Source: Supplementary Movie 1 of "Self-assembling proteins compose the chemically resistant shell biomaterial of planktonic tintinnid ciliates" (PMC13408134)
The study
Tintinnids are single-celled planktonic ciliates, each living in a vase- or tube-shaped shell (lorica). The material for a new shell is produced during the cell cycle, stored in the cell as secretory granules and released into the surrounding water. The authors use single-cell transcriptomics, mass spectrometry of shells and protein structure prediction to ask what the shells of the tintinnid Schmidingerella are made of.

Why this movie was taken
It is the paper's only movie and gives a direct view of the material outside the cell, alongside the molecular work. It is a light-microscope timelapse of shell-forming material secreted by one Schmidingerella specimen onto a glass slide. It is a single panel; no stain, fluorescent marker or treatment is mentioned. The opening label reads "Shell-forming material on a glass slide (Timelapse)". A clock in seconds is printed later, reading 214 s in the last usable frame; the opening frame shows no clock. Frame interval and scale are not given.

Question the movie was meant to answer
What, if anything, happens to the secreted shell-forming material over time once it is outside the cell?

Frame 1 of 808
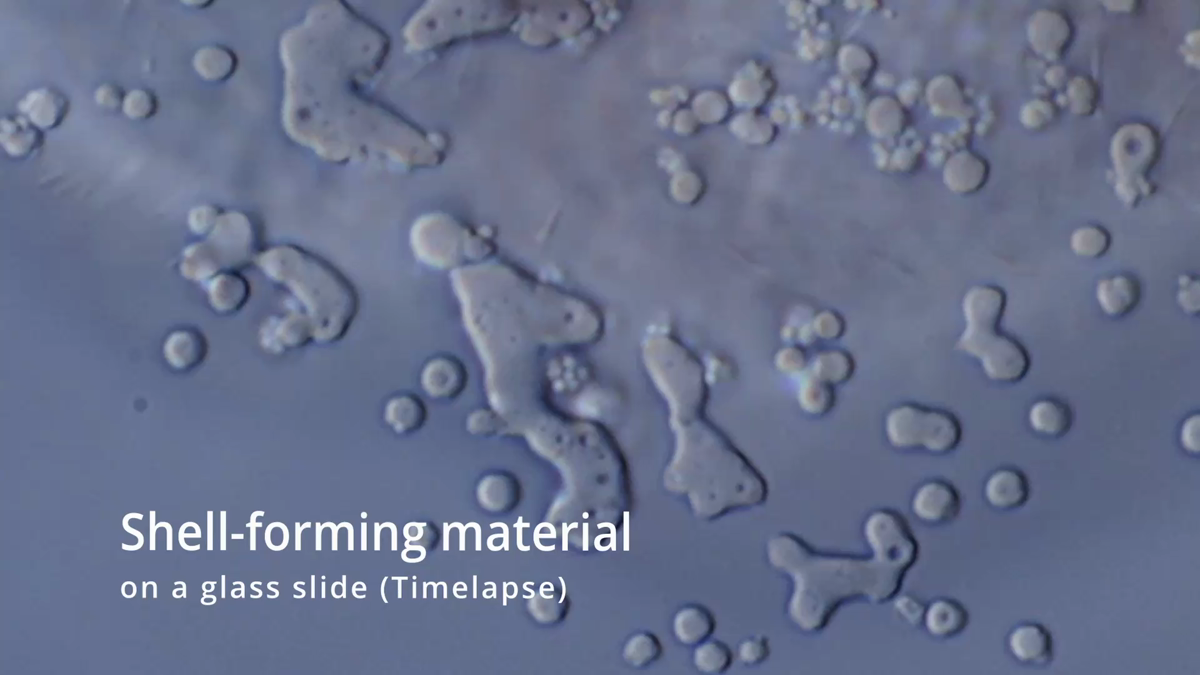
The system here is secreted building material without its builder: no cell body is recognisable in this field, only what one Schmidingerella released onto glass. Normally, a tintinnid makes this material during the cell cycle, stores it in secretory granules and releases it, and the cell then shapes it into a new lorica. On the slide that shaping is absent, so the movie tests what the material does by itself: stay granular, disperse, harden, spread or join up.

The material already exists in several states. Many granules are separate and round. Grape-like clusters of much smaller beads are probably single granules that have broken into subunits, as released *Schmidingerella* granules are known to do on touching seawater, before the subunits swell and merge with neighbours (PMC12235346). Others form dumbbells with a smooth waist and no visible partition, and the largest are branched, lobed sheets with continuous, almost uniform interiors. This series suggests that granules merge like a viscous, cohesive fluid, although one frame cannot show the order. The few small dark pits in the sheets are cavities or trapped water. Sharp edges, visible without stain through refractive index differences, show that the material has not dissolved. Irregular outlines suggest that surface tension has not rounded the sheets, perhaps because of stiffness or adhesion to glass.

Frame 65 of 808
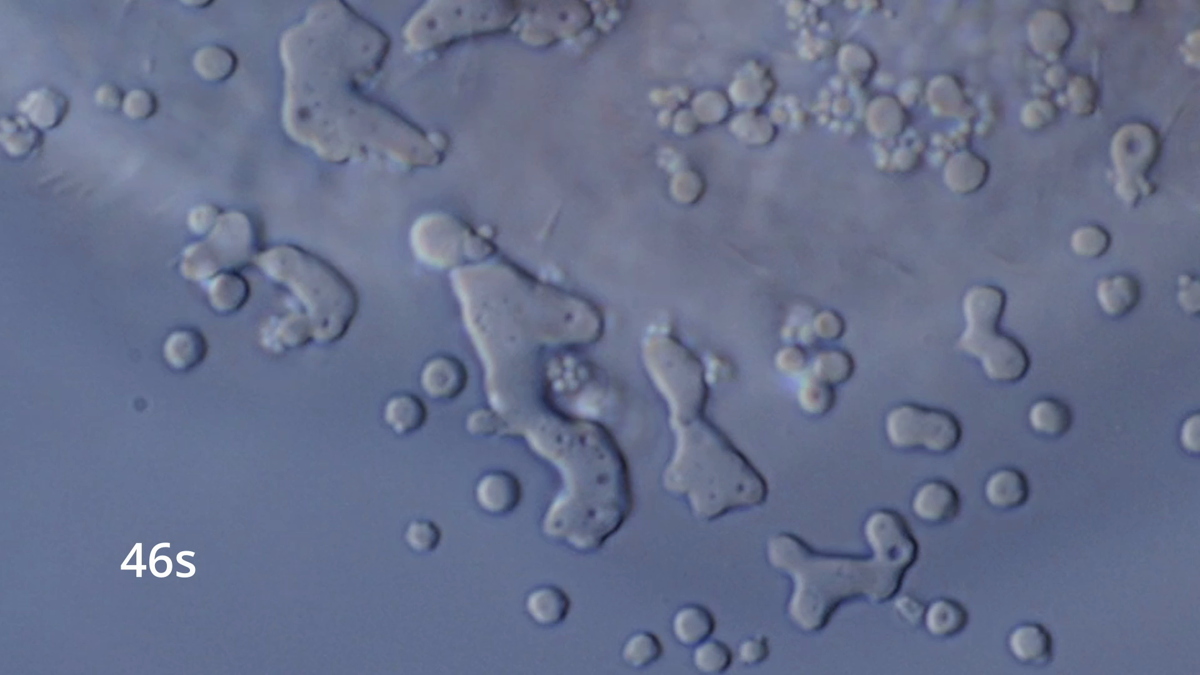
The shell-forming material does not visibly change here. The dumbbells keep their waists, the beads in the grape-like clusters keep their boundaries, and the branched sheets keep their lobes and few pits. The small granule now clear beside the lower end of the longest sheet is not newly secreted, because it was already there beneath the title.

This stillness says nothing about how stiff or stable the material is, because the same picture is held throughout and the 46 s label belongs to it. It therefore cannot separate a set solid from a thick fluid that is still merging. The movie does not state when its clock starts; in a published series of the same material, 0 s shows granules just released and broken into subunits, and by 46 s they have merged into an amorphous mass (PMC12235346). The sheets and dumbbells seen here fit that early stage, within about a minute of release. The useful baseline is twofold: granules that touch but remain separate, and interiors that are still almost smooth.

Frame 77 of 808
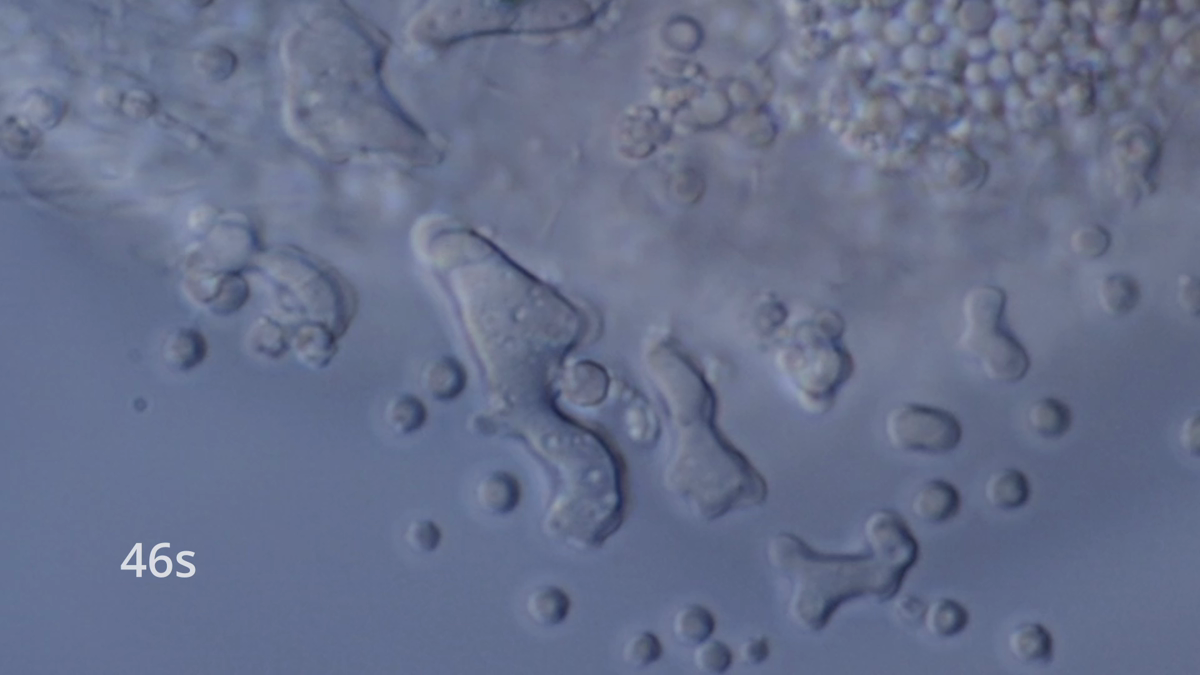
The shell-forming material appears to be merging and relaxing like a thick, cohesive fluid. The capsule-like dumbbell is losing its waist, the pinched sheet is thickening at its neck, and the longest sheet is drawing in its side lobe while becoming more continuous with the granule at its upper end. Surface tension probably drives this by filling necks and pulling in projections. Isolated granules keep their places and sizes, which argues against general swelling or dissolution.

The movie is cross-fading to a later state: the retracting lobe has two overlapping outlines and the clock is fading at 46 s. The true speed therefore cannot be read here, and the earlier stillness looks like a held image. Focus has probably shifted too, since the pits switch from dark to bright, so pit changes and some lost granule boundaries remain uncertain. The densely packed granules fading in could have drifted in or come into focus; new secretion is not shown.

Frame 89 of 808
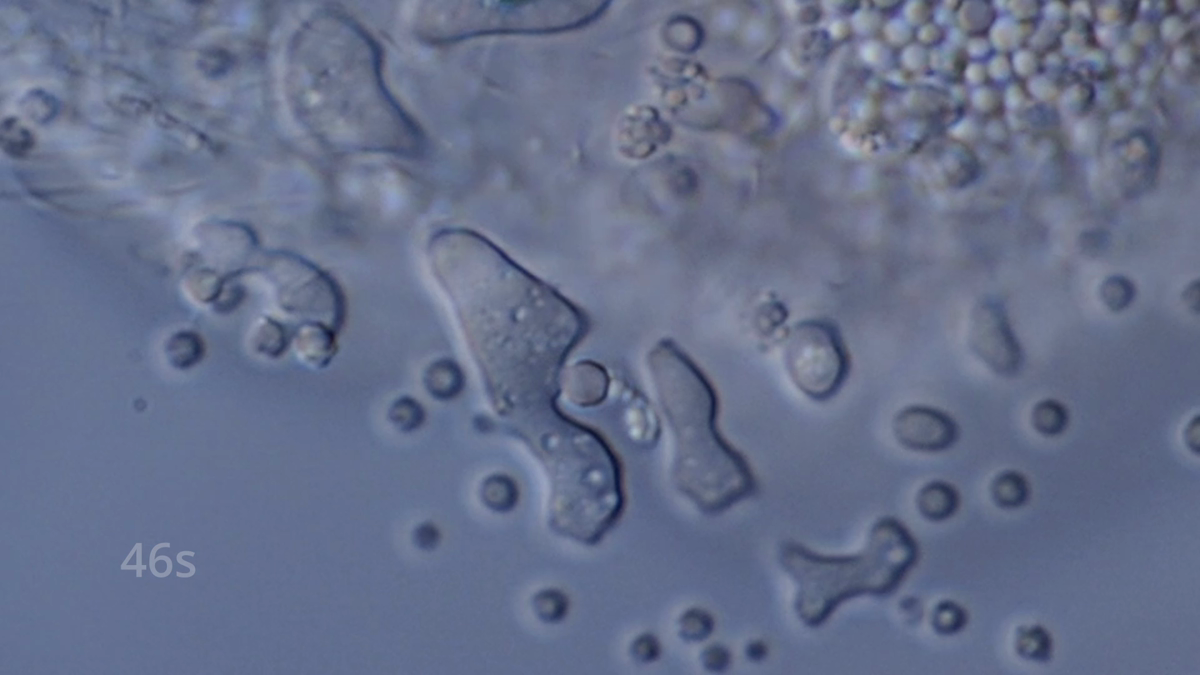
The shell-forming material is settling into fewer, more compact bodies, as expected if a viscous, cohesive fluid merges and then reduces its surface area. The fade to the later state is now nearly complete. The lumpy cluster right of the middle sheet has become one smooth oval with an inclusion, the capsule-like dumbbell is an oval without a waist, and the three-armed body has shorter arms and no pinch at its rounded arm. The longest sheet has taken in the large granule at its upper tip and lost its side lobe.

The longest sheet's upper lobe, almost smooth before, also holds many tiny specks. They are probably the first small chambers: in other recordings of this material, merged granules start to fill with minute chambers (PMC12235346). The poorer focus here limits how many can be trusted.

Merging is selective. A round granule now sits in the long sheet's notch, where a beaded one was before, and keeps its full outline, and a nearby grape-like cluster stays beaded. Proximity alone is therefore not enough; differences in height, surface or maturity could explain this. Corners persisting on the sheets suggest adhesion to glass or stiffness. The blend still hides the rate.

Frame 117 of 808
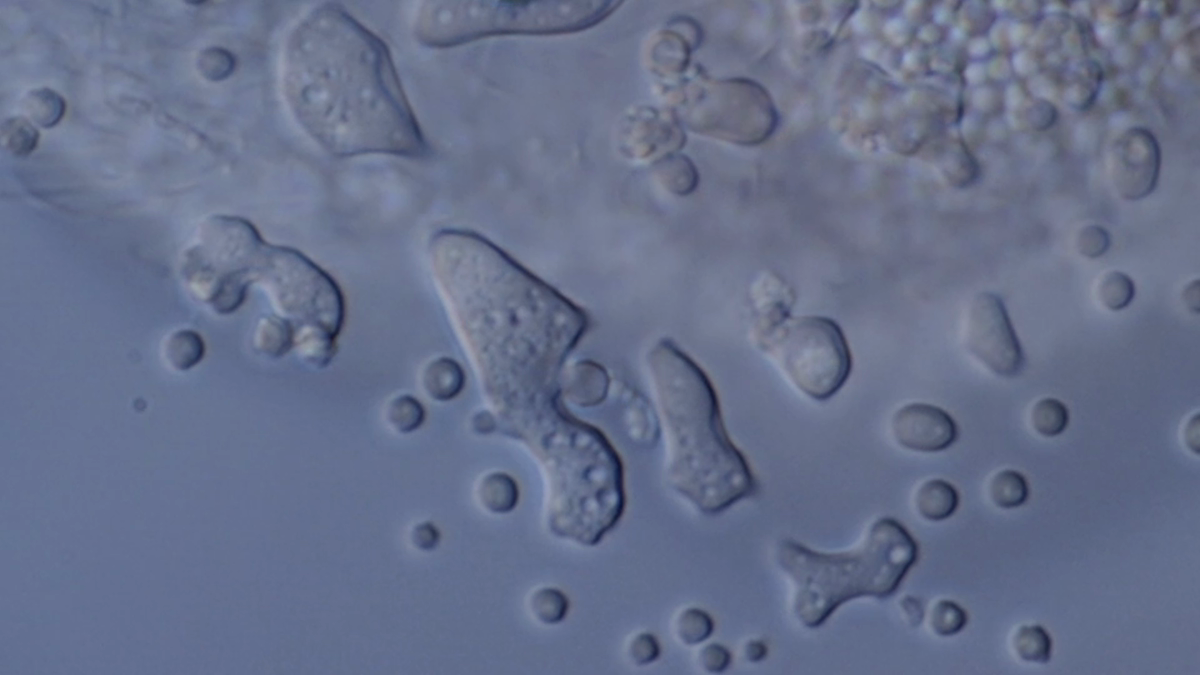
The merged bodies begin to fill with small round cavities, while their outlines hardly change. The long sheet keeps its neck and corners, the oval right of the middle sheet keeps its shape and the three-armed body keeps its arms. The long sheet's lower lobe, which had a handful of pits, now shows a crowd of cavities of different sizes, and its upper lobe, the lower end of the middle sheet and the large upper-left sheet are becoming pitted too. The focus shifts at the same moment and sharpens whatever lies inside, but small isolated granules pass through the same shift without gaining comparable cavities, so focus alone is unlikely to explain the increase. Phase separation or water entering the material would both produce such chambers.

The round granule in the notch still has its own boundary, so that contact still shows no merging. Granules near the upper beaded cluster sharpen in place rather than arriving or being secreted. The curved body left of the long sheet looks more continuous, either by merging or because of the different optical section. Most of the interval is a held image and no clock is visible, so no rate can be given.

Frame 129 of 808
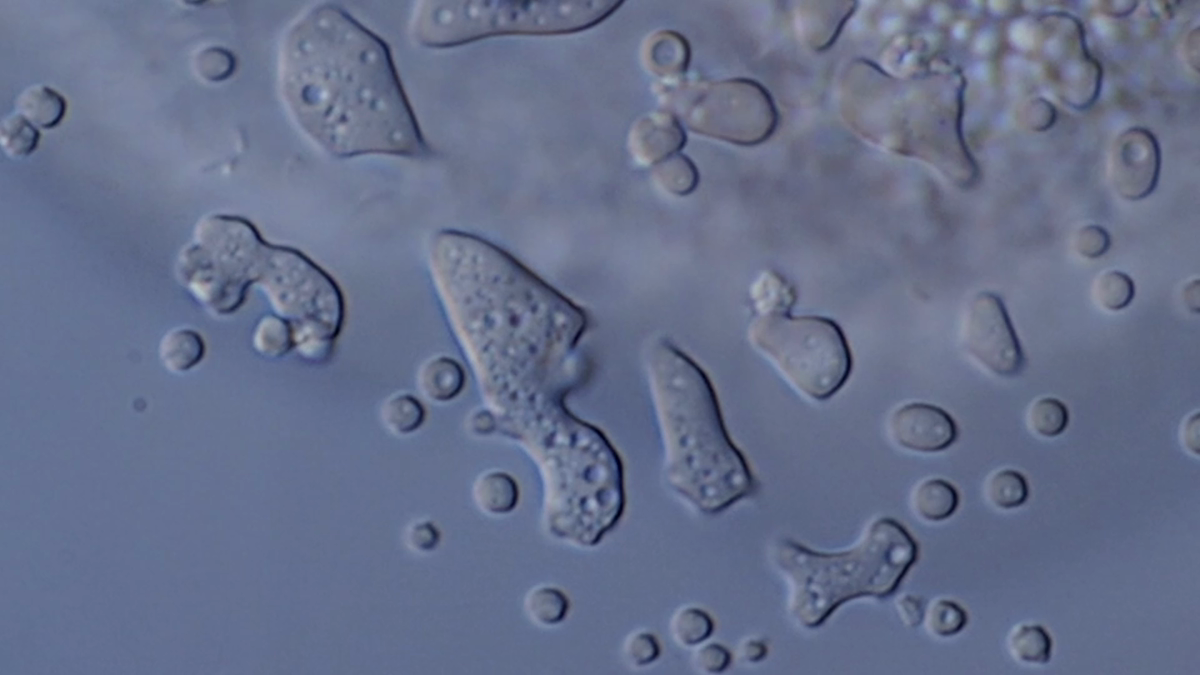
The material is doing two things at once: beaded granules are becoming continuous, and the bodies already merged are turning foamy. The lower lump of the upper beaded cluster has become a smooth, rounded granule, so its merging was delayed rather than blocked. The oval right of the middle sheet has gained a smooth shoulder where small beads joined it, leaving a tighter knot of beads at its tip. Beside the packed mass, a lumpy body is now a smooth, concave-sided sheet. Probably the small beads fuse first and their surfaces then relax.

Cavities now crowd both lobes and the neck of the long sheet, and speckle the three-armed body, the curved body and the lower half of the middle sheet. The newly smoothed bodies have almost none, which suggests that chambers form only after the material has become continuous. Isolated granules keep their sizes and have at most a faint spot.

The round granule in the long sheet's notch has gone, and a smaller, blurred bulge remains on the sheet. It may have merged, but its outline fades in place during a cross-fade, so drift or defocus remains possible. The long sheet keeps its corners and neck, consistent with adhesion or stiffness. No clock is visible.

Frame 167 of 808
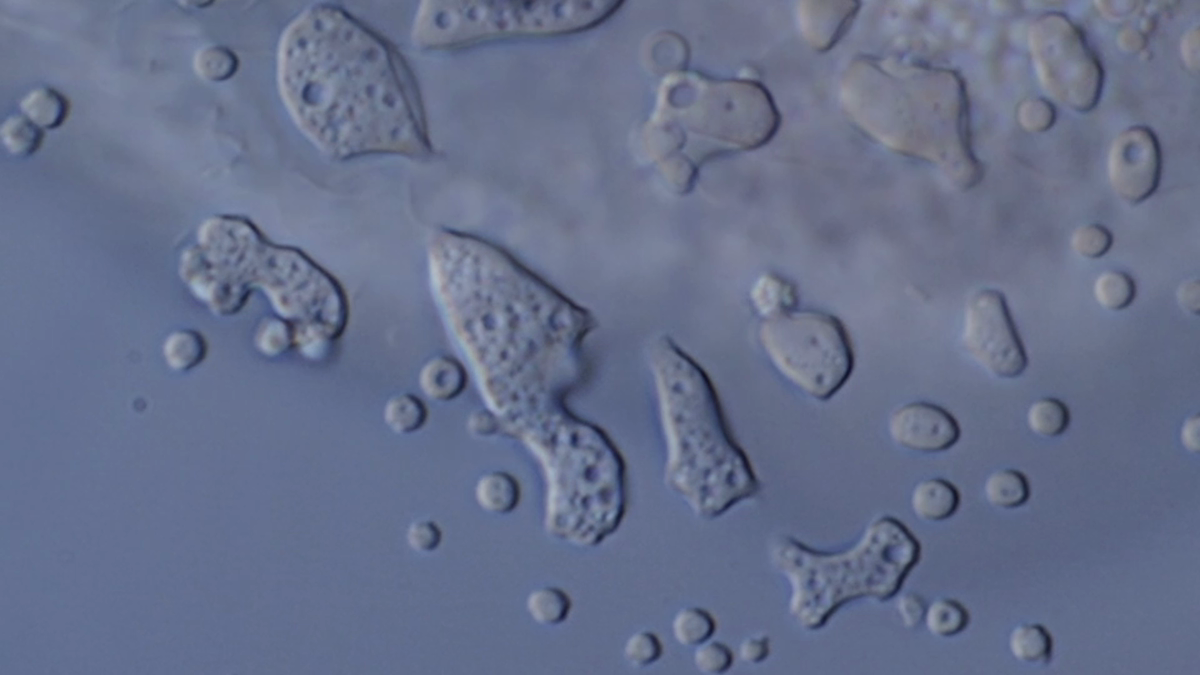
The shell-forming material is joining up further and smoothing its outline, while chambers go on multiplying inside the bodies that merged earlier. In the upper cluster the smooth oval now reaches the granule below it through a concave bridge, and a round cavity has appeared where the oval met the beads. That large cavity may be water caught as neighbours closed around it. Trapping cannot explain the others, because small pits are also appearing inside the middle sheet, the capsule-like body and the oval, whose interiors were already continuous; phase separation or water uptake fits those better.

Beside the packed mass, a lumpy body is now a smooth oval, and the concave-sided sheet has lost its beaded cap and ragged edge. The body right of the middle sheet has drawn in its shoulder, yet the bead knot at its tip persists, so some beads still resist merging.

The long sheet and three-armed body keep their corners, while isolated granules keep their sizes. These changes arrive in a late cross-fade after a held image, so the rate is unknown, and fading cluster granules may be remnants of the earlier image. Pits turning dark reflects focus; their greater number does not.

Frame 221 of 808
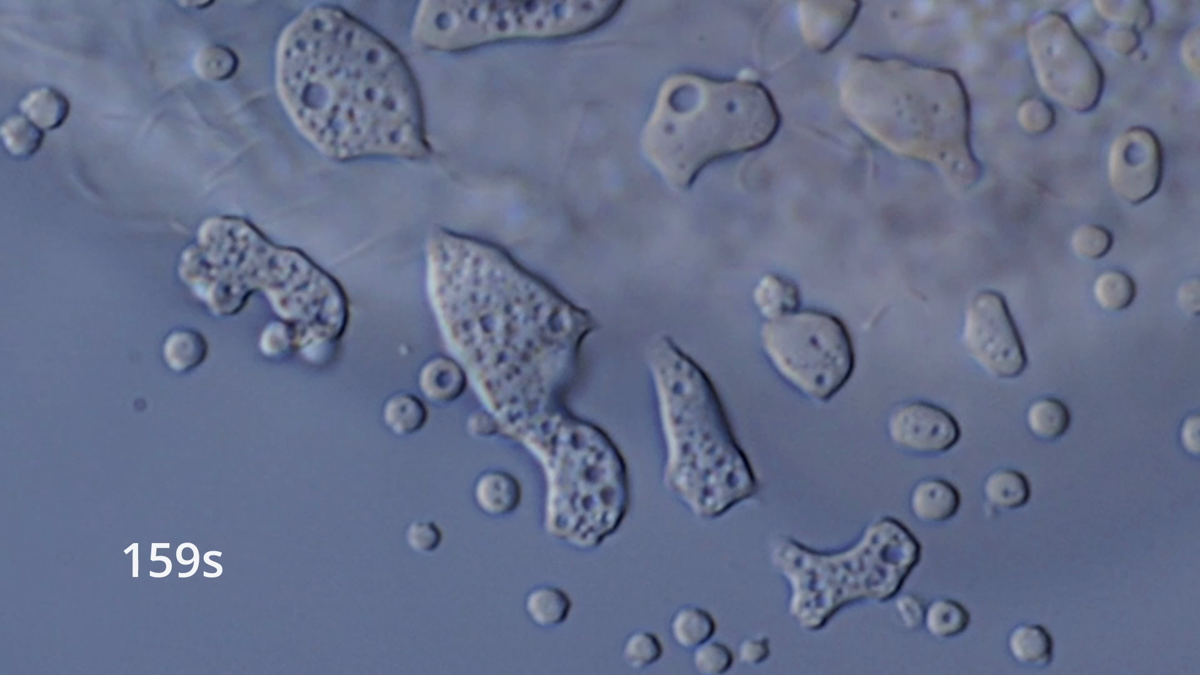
The upper cluster has become one continuous sheet, the clearest case yet of separate bodies joining. Its lower granule is now a pointed corner with no boundary, and the round cavity persists inside. The outlines around the cluster vanished as the fade finished, so they were probably remnants of the earlier image. The large sheet at upper left now has a single convex margin along its side, consistent with surface tension or internal pressure rounding it, although it remains drawn to a point at its lower end.

The clock now reads 159 s. If both labels belong to the states shown, this remodelling took just under two minutes, fast enough for a thick fluid but slow enough to leave corners. Between the last two states little else moves: the cluster's cavity widens slightly, the long sheet's upper lobe broadens by a few per cent at most, and the small pits become a little larger. The older merged bodies are by now densely pitted, whereas the newly joined sheets are still nearly clear, as expected if chambers appear after merging. The fine strands in the water are unidentified. The bead knot, touching granule pairs and isolated granules remain distinct.

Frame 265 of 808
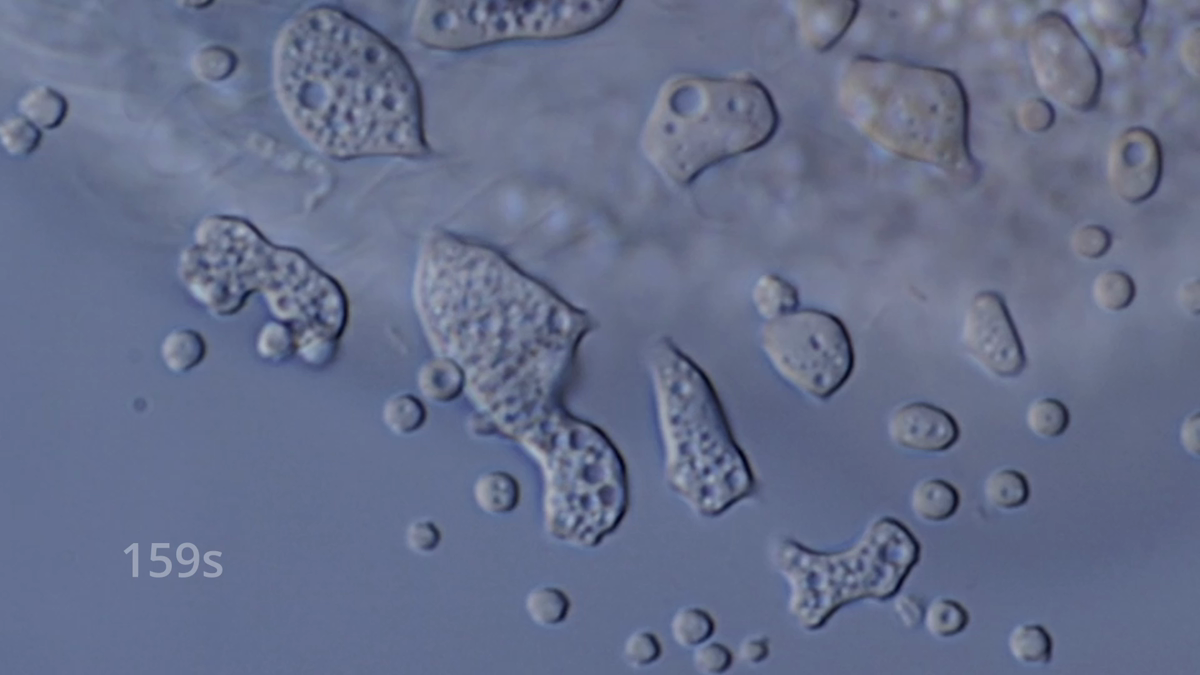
The longest sheet is now broadening as its chambers multiply, so it is probably swelling rather than only rounding up. Its upper lobe pushes outward on the side facing the nearby ring-shaped granule, while its opposite corner and lower lobe barely move, and the interior of that lobe becomes packed with fine cavities. Swelling during foaming is reported for this material (PMC12235346), though wetting of the glass or relaxation of the drawn-out tip could also contribute. The margin now reaches the granule, which keeps its outline: contact without visible merging so far, or overlap at different heights.

Small additions to larger bodies also continue. The bead on the upper cluster's top edge is sinking into a smooth corner, and the large cavity inside that sheet looks wider. In the packed mass, the small granule below the oval still has a clear gap around it, so these two have not joined.

The bead knot and isolated granules persist. A beaded chain appearing among the strands is unidentified and may have drifted in or come into focus. The 159 s label is fading and another cross-fade is under way, so no rate follows.

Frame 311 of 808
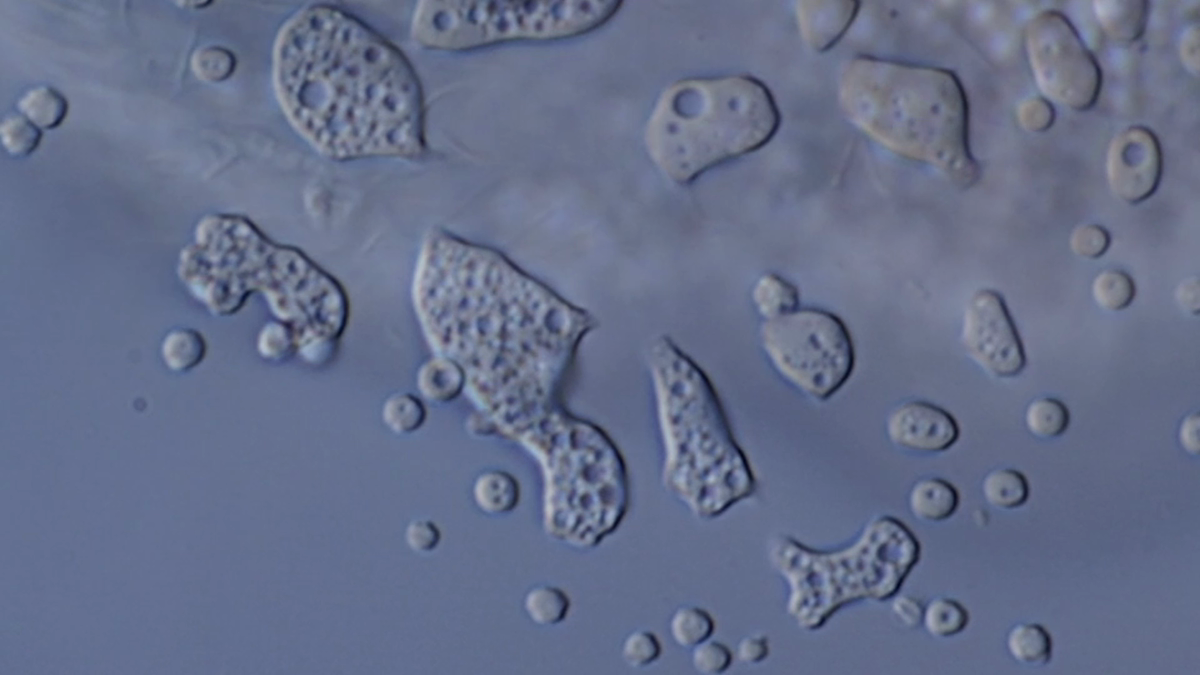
The merged bodies are still foaming and slowly widening. The long sheet keeps its neck and corners, but its upper lobe remains broadened and gains slightly more width, so the earlier bulge was not a passing blend of two images. Chambers in that lobe, in the wedge-shaped middle sheet and in the oval right of it are becoming easier to tell apart, and a second set of tiny pits is showing in the upper cluster around its large cavity. The ring-shaped granule against the long sheet's margin still has a complete outline, so contact has not led to visible merging.

Small additions continue to be absorbed: the last trace of the bead on the upper cluster's top edge has gone, leaving a smooth corner. The sheet beside the packed mass ends in a rounded knob on a concave neck, perhaps a granule partly merged with it. The bead knot on the oval persists but its beads look less sharply separated.

Most of the interval is a held image, with the changes arriving only at its end and no clock, so no rate follows. The beaded chain has gone and the hazy beads have faded, meaning loose material moved or focus shifted; dissolution is not shown.

